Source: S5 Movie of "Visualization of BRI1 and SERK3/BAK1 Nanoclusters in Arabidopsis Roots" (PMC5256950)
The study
The authors use live imaging of Arabidopsis thaliana seedling roots to examine how the brassinosteroid receptor BRI1 and its co-receptor SERK3/BAK1 are arranged and move at the plasma membrane, with and without hormone.

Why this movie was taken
It is one of two movies of the co-receptor, alongside movies of BRI1-GFP. The caption says only SERK3-GFP; the text uses both GFP and mCherry fusions of SERK3, under the native promoter, so the tag is taken from the caption. Hormone treatment is not stated. Single greyscale panel; brightness reports the tagged SERK3. The method is most likely variable-angle epifluorescence microscopy (VAEM), which lights a thin layer at the surface of epidermal cells in the root elongation zone; because the root is curved, only a narrow strip is in range. Scale bar 10 µm. The methods give one frame per 100 ms for movies of 250 or 500 frames; this file has 299 frames, so its timing is unsure.

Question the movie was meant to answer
How is SERK3 distributed at the cell surface, and how does its signal behave over time?

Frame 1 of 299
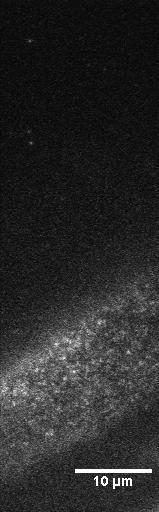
The outer plasma membrane of a root epidermal cell carries SERK3 as many small clusters within a weaker, more even pool. SERK3, also called BAK1, is a membrane-spanning receptor kinase with a short extracellular leucine-rich-repeat domain. Other work shows that brassinosteroid bound to BRI1 completes a docking surface for SERK3. The two kinase domains then phosphorylate each other and start signalling that promotes cell elongation. In roots, some BRI1 and SERK3 may already be paired before the hormone arrives [PMC5383397]. SERK3 also partners immune receptors such as FLS2, so its clusters need not all contain BRI1.

In this frame, SERK3-GFP forms closely packed puncta of unequal brightness along an oblique strip roughly 15 µm wide, probably the outward face of one elongating cell. The brightest puncta probably hold more SERK3 molecules, although spots this close to the resolution limit could also be unresolved neighbours, and camera noise adds to the fine grain. The signal fades at the strip's flanks, probably where the membrane curves out of the illuminated layer, so darkness there does not show that SERK3 is absent. A few isolated spots beyond the strip have no clear cellular origin.

One frame cannot separate stable clusters from passing ones. The movie will test whether puncta stay put, diffuse sideways, or appear and vanish through membrane trafficking, and whether the overall signal lasts.

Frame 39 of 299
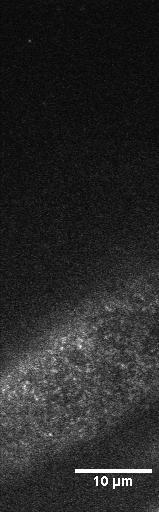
SERK3 keeps its overall distribution at the cell surface, and many of its clusters stay at one place throughout this interval while a few switch on or off there. More than 100 sites stand above the pool whenever several successive frames are averaged, far more than chance overlap would give, so much of the flicker between single frames is noise laid over stable clusters.

Real changes are sharper. One punctum in the mid-face is steady through about frame 20, then loses most of its brightness within about four frames. A cluster just inside the upper flank appears abruptly at about frame 20 and stays, and another nearer the end of the visible face strengthens at about frame 16 and also stays. A fourth, near the upper flank, peaks at frames 11 to 20 and then persists more dimly. If frames are 100 ms apart, many clusters therefore last at least several seconds.

Such limited movement suggests local confinement; for the receptor FLS2, the cell wall and cytoskeleton both restrict lateral diffusion [PMC6601011]. The abrupt gain or loss probably reflects SERK3 joining or leaving a site, vesicle delivery or endocytosis, or bleaching of a few molecules. The surface signal falls smoothly by about 7%, more likely through bleaching than SERK3 loss.

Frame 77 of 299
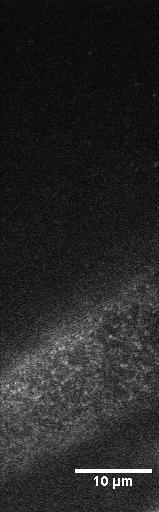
Some SERK3 clusters are held at fixed sites in the plasma membrane, and their brightness changes more than their position does. The cluster just inside the upper flank that appeared at about frame 20 dims only partly around frames 45 to 47, recovers, and remains bright through frame 77. It has stayed within about 0.2 µm for nearly 6 s at 100 ms per frame, so the dip is not a departure. The strong cluster nearer the end of the visible face is just as fixed, though weaker by frame 77.

Other sites lose their SERK3. A mid-face cluster present since the start fades between about frames 62 and 68, and one near the lower flank fades after about frame 70. Neither visibly slides away.

Long stays with eventual loss in place favour lasting local confinement, probably by the cell wall or cortical scaffolds, with SERK3 molecules possibly exchanging at the site. Fading could mean dispersal, endocytosis or bleaching, which look alike here. The even pool persists, dimmer by about another 7%, consistent with gradual bleaching rather than wholesale internalisation.

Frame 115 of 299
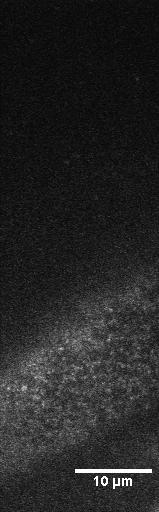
SERK3 clusters at the cell surface show a range of lifetimes, and the durable ones gain and lose signal gradually without leaving their sites. The brightest, nearer the end of the visible face, weakens at about frames 75 to 80 and recovers by frame 90. It has kept its place to within about 0.3 µm since frame 16, about 10 s if frames are 100 ms apart. The older cluster inside the upper flank declines to about half its brightness near frame 104, then brightens again at frames 112 to 117, when SERK3 also shows slightly to one side of it. The recovery could therefore be renewed occupancy of the site or a new neighbour arriving beside it.

A third cluster, far from these in the cell face, has built up since about frame 35, peaks at frames 102 to 104 and is declining by 115. Such slow build-up at one place suits SERK3 accumulating in confined membrane better than a single vesicle passing beneath it.

About 100 other sites also stay above the pool throughout, while fainter or faster SERK3 could still be missed. The diffuse pool loses about a tenth of its signal but keeps its distribution, so there is no sign of bulk SERK3 removal.

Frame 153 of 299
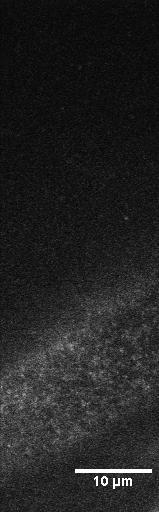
SERK3 clusters continue to turn over within a persistent membrane pool, and one of the most durable now loses its identity. The bright cluster nearer the end of the visible face, present since about frame 16, stays within about 0.3 µm while weakening from about frame 130, then falls to near the level of the pool at about frame 145. It has held its site for about 13 s at 100 ms per frame, so confinement can last many seconds although the bright assembly eventually ends.

It fades without visibly sliding away, which fits SERK3 dispersing into the pool or being internalised; clathrin foci in Arabidopsis roots last about 10 s on average [PMC5401915], so the duration alone cannot exclude endocytosis. Bleaching of its last bright molecules could look similar. The cluster inside the upper flank also drops but remains faintly at the same spot. The more distant cluster that had peaked at frames 102 to 104 is gone by about frame 120.

By frame 153 fewer puncta stand out and the signal is about 12% weaker than at frame 115, but SERK3 still covers the same strip. Gradual bleaching explains this more simply than bulk removal.

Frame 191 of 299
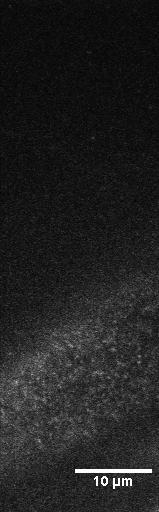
SERK3 mostly keeps to fixed places, but one cluster now visibly slides along the membrane. Inside the upper flank, it becomes distinct at about frame 178 and moves roughly 0.5 µm over about 1 s, if frames are 100 ms apart, then holds its new place through frame 191. SERK3 is therefore not always locked in position; a loosely tethered cluster or a vesicle just beneath the membrane could move this way.

Nearby, SERK3 forms a loose patch that lasts from about frame 148 to beyond 172 and shifts within about 0.7 µm. Its compact bright peak at frame 166 is a flicker of roughly one frame on this patch, so the assembly lasted some 3 s rather than flashing once. Several unresolved clusters moving or fluctuating together would look the same.

A dimmer cluster deeper in the cell face behaves differently. It builds from about frame 168, peaks near 180 and weakens by 191, all at one place, which again supports local confinement. Clusters can thus be fixed, loosely wandering or briefly mobile within the same membrane.

SERK3 still covers the same face, with about 6% dimming, giving no sign of bulk internalisation.

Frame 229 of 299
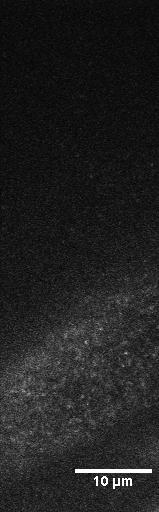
SERK3 clusters still build up and weaken at fixed sites while the surrounding membrane pool persists. Deep in the cell face, one weak site that has been present for several seconds flares at frame 216 and sinks into the pool by about 221. A mid-face cluster brightens from about frame 204 and is still present, more weakly, at 229, having kept its place for about 2.5 s at 100 ms per frame.

The brightest event is inside the upper flank. SERK3 begins to rise there at about frame 220, peaks at 222 to 224, and then declines over several frames while staying within about 0.1 µm. It is dimmer but still at the site at frame 229. A second spot nearly 3 µm away was already faintly present at about frame 218 and becomes distinct at 229. The two coexist, so this is not one vesicle racing between them. A sudden rise with a slower decay in place would suit a vesicle delivering SERK3 that then partly spreads, although SERK3 gathering at the site, or a bright vesicle pausing beneath the membrane, would look alike.

The pool dims by about 8%, continuing the earlier gradual loss.

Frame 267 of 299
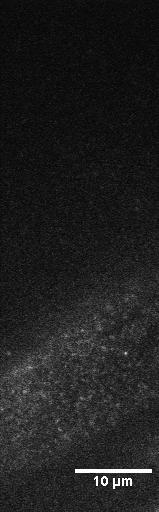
Most SERK3 clusters still fluctuate gradually at fixed sites, but one new punctum behaves quite differently. It appears in the cell face at frame 229, where no lasting cluster had been, and stays within about 0.1 µm through frame 267. It switches between bright and almost completely dark, often from one frame to the next, and returns to a similar brightness after each dark spell. SERK3 molecules leaving and rejoining a cluster would be expected to change it by degrees. All-or-none switching suits a single blinking emitter better: perhaps one firmly held GFP, or an unrelated fluorescent particle. A spot well outside the cell face is also fixed and bright from about frame 242 to 256, so a stuck particle remains likely. Its behaviour should not be taken as repeated SERK3 binding.

A mid-face cluster shows the more usual course. SERK3 gathers there from about frame 231, peaks at 235 to 245, stays within about 0.2 µm, and sinks into the pool by about 254. This brief gathering of about 2 s, if frames are 100 ms apart, fits temporary local confinement.

About 90 other sites stay above the pool throughout. The SERK3 pool persists, dimmer by about 7%, with no sign of bulk internalisation.

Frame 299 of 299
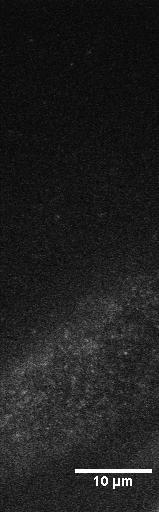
SERK3 ends the movie as it began, a membrane pool carrying many fixed clusters and a few mobile ones. Near the lower flank, a cluster that formed at about frame 264 brightens to a peak at 273 and is gone by about 280. It wanders over about half a micrometre during this 1.5 s, at 100 ms per frame, so it is less tightly held than its neighbours; two adjacent unresolved clusters alternating in brightness would look similar. Inside the upper flank, SERK3 remains above the pool at the site first occupied at about frame 20. It is easily seen at 278 and 283 and weaker by 299, but it does not leave.

The blinking punctum noted earlier is dark at 272, bright at the same spot at 278, 283 and 288, dark at 294 and visible again at 299. Over 70 frames, about 7 s, it keeps the same position and the same all-or-none switching, which still favours a single immobile emitter or stuck particle over a SERK3 cluster filling and emptying.

Fewer clusters stand out by 299. About 47% of the starting signal has gone, smoothly, so bleaching is the simplest cause, and the retained pool gives no sign of bulk internalisation. Without BRI1 imaged alongside, these clusters cannot be called signalling complexes.

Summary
SERK3/BAK1 is a co-receptor kinase that other work shows joining BRI1 once brassinosteroid is bound, and also partnering immune receptors. How it is spread over the plasma membrane could therefore affect which partners it meets. Here SERK3-GFP occupies the outer face of a root epidermal cell as dense, unequal puncta within a more even pool, and keeps that arrangement for 299 frames, about 30 s if frames are 100 ms apart.

Within it, SERK3 sites turn over at very different speeds. Roughly 100 sites stay above the pool through each stretch of about 4 s. One cluster holds within about 0.3 µm from frame 16 to 145 (about 13 s), and another site, bright from frame 20, is still faintly occupied at 299. Others last about 2 s, such as a mid-face cluster at frames 231–254. A few move: one slides about 0.5 µm in 1 s near frame 180. The signal falls smoothly by about 47%, more likely through bleaching than bulk internalisation.

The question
The movie answers partly. Distribution is clear: SERK3 forms puncta within a weaker membrane pool, best seen in frames 1 and 77 and still present at 153, 229 and 299. Over time, most traceable clusters brighten and fade in place, which favours local confinement. Of the brightest sites, about 55% are still occupied after 2 s, 30% after 8 s and 25% after 15–25 s, against 7–8% expected by chance. Focus stays steady, but noise makes single-frame flicker unreliable, bleaching shortens apparent lifetimes, fast molecules merge into the pool, and the frame interval is unsure. The movie cannot show a hormone effect, association with BRI1, or whether fading means dispersal or endocytosis. The pattern of BRI1-GFP without hormone, in the companion movie, changes at a similar pace, so this stability is not special to SERK3. Tagging BAK1 also impairs its immune function [PMC5383397], which could alter its partners.

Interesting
1. Many SERK3 sites are held or reused for far longer than chance allows (frames 16–145 and 20–299). They may be fixed membrane domains held by the wall or cortex, as for FLS2, whose mobility rises when either the wall or the cytoskeleton is disturbed [PMC6601011]. Confidence in persistence is good; confidence in its cause is low. Photobleaching single clusters would show whether SERK3 exchanges, and plasmolysis or cytoskeletal drugs would test the anchor.

2. One punctum stays within about 0.1 µm but switches fully on and off from frame to frame (frames 229–299). This looks like a single blinking emitter, perhaps one immobile GFP or a stuck particle, rather than a cluster filling and emptying. Confidence is moderate. An untagged root and a small stage movement would test this.

3. Some clusters rise and decline within a few seconds or move (frames 178–191, 220–229 and 264–280). They could be vesicle delivery, loosely tethered clusters or brief gatherings. Clathrin foci in Arabidopsis roots average about 10 s [PMC5401915], so the briefest events do not obviously match a whole endocytic cycle, although that average left out short tracks. Confidence is low. Two-colour imaging with clathrin light chain or a trans-Golgi/early endosome marker, with actin and endocytosis inhibitors, could separate them.

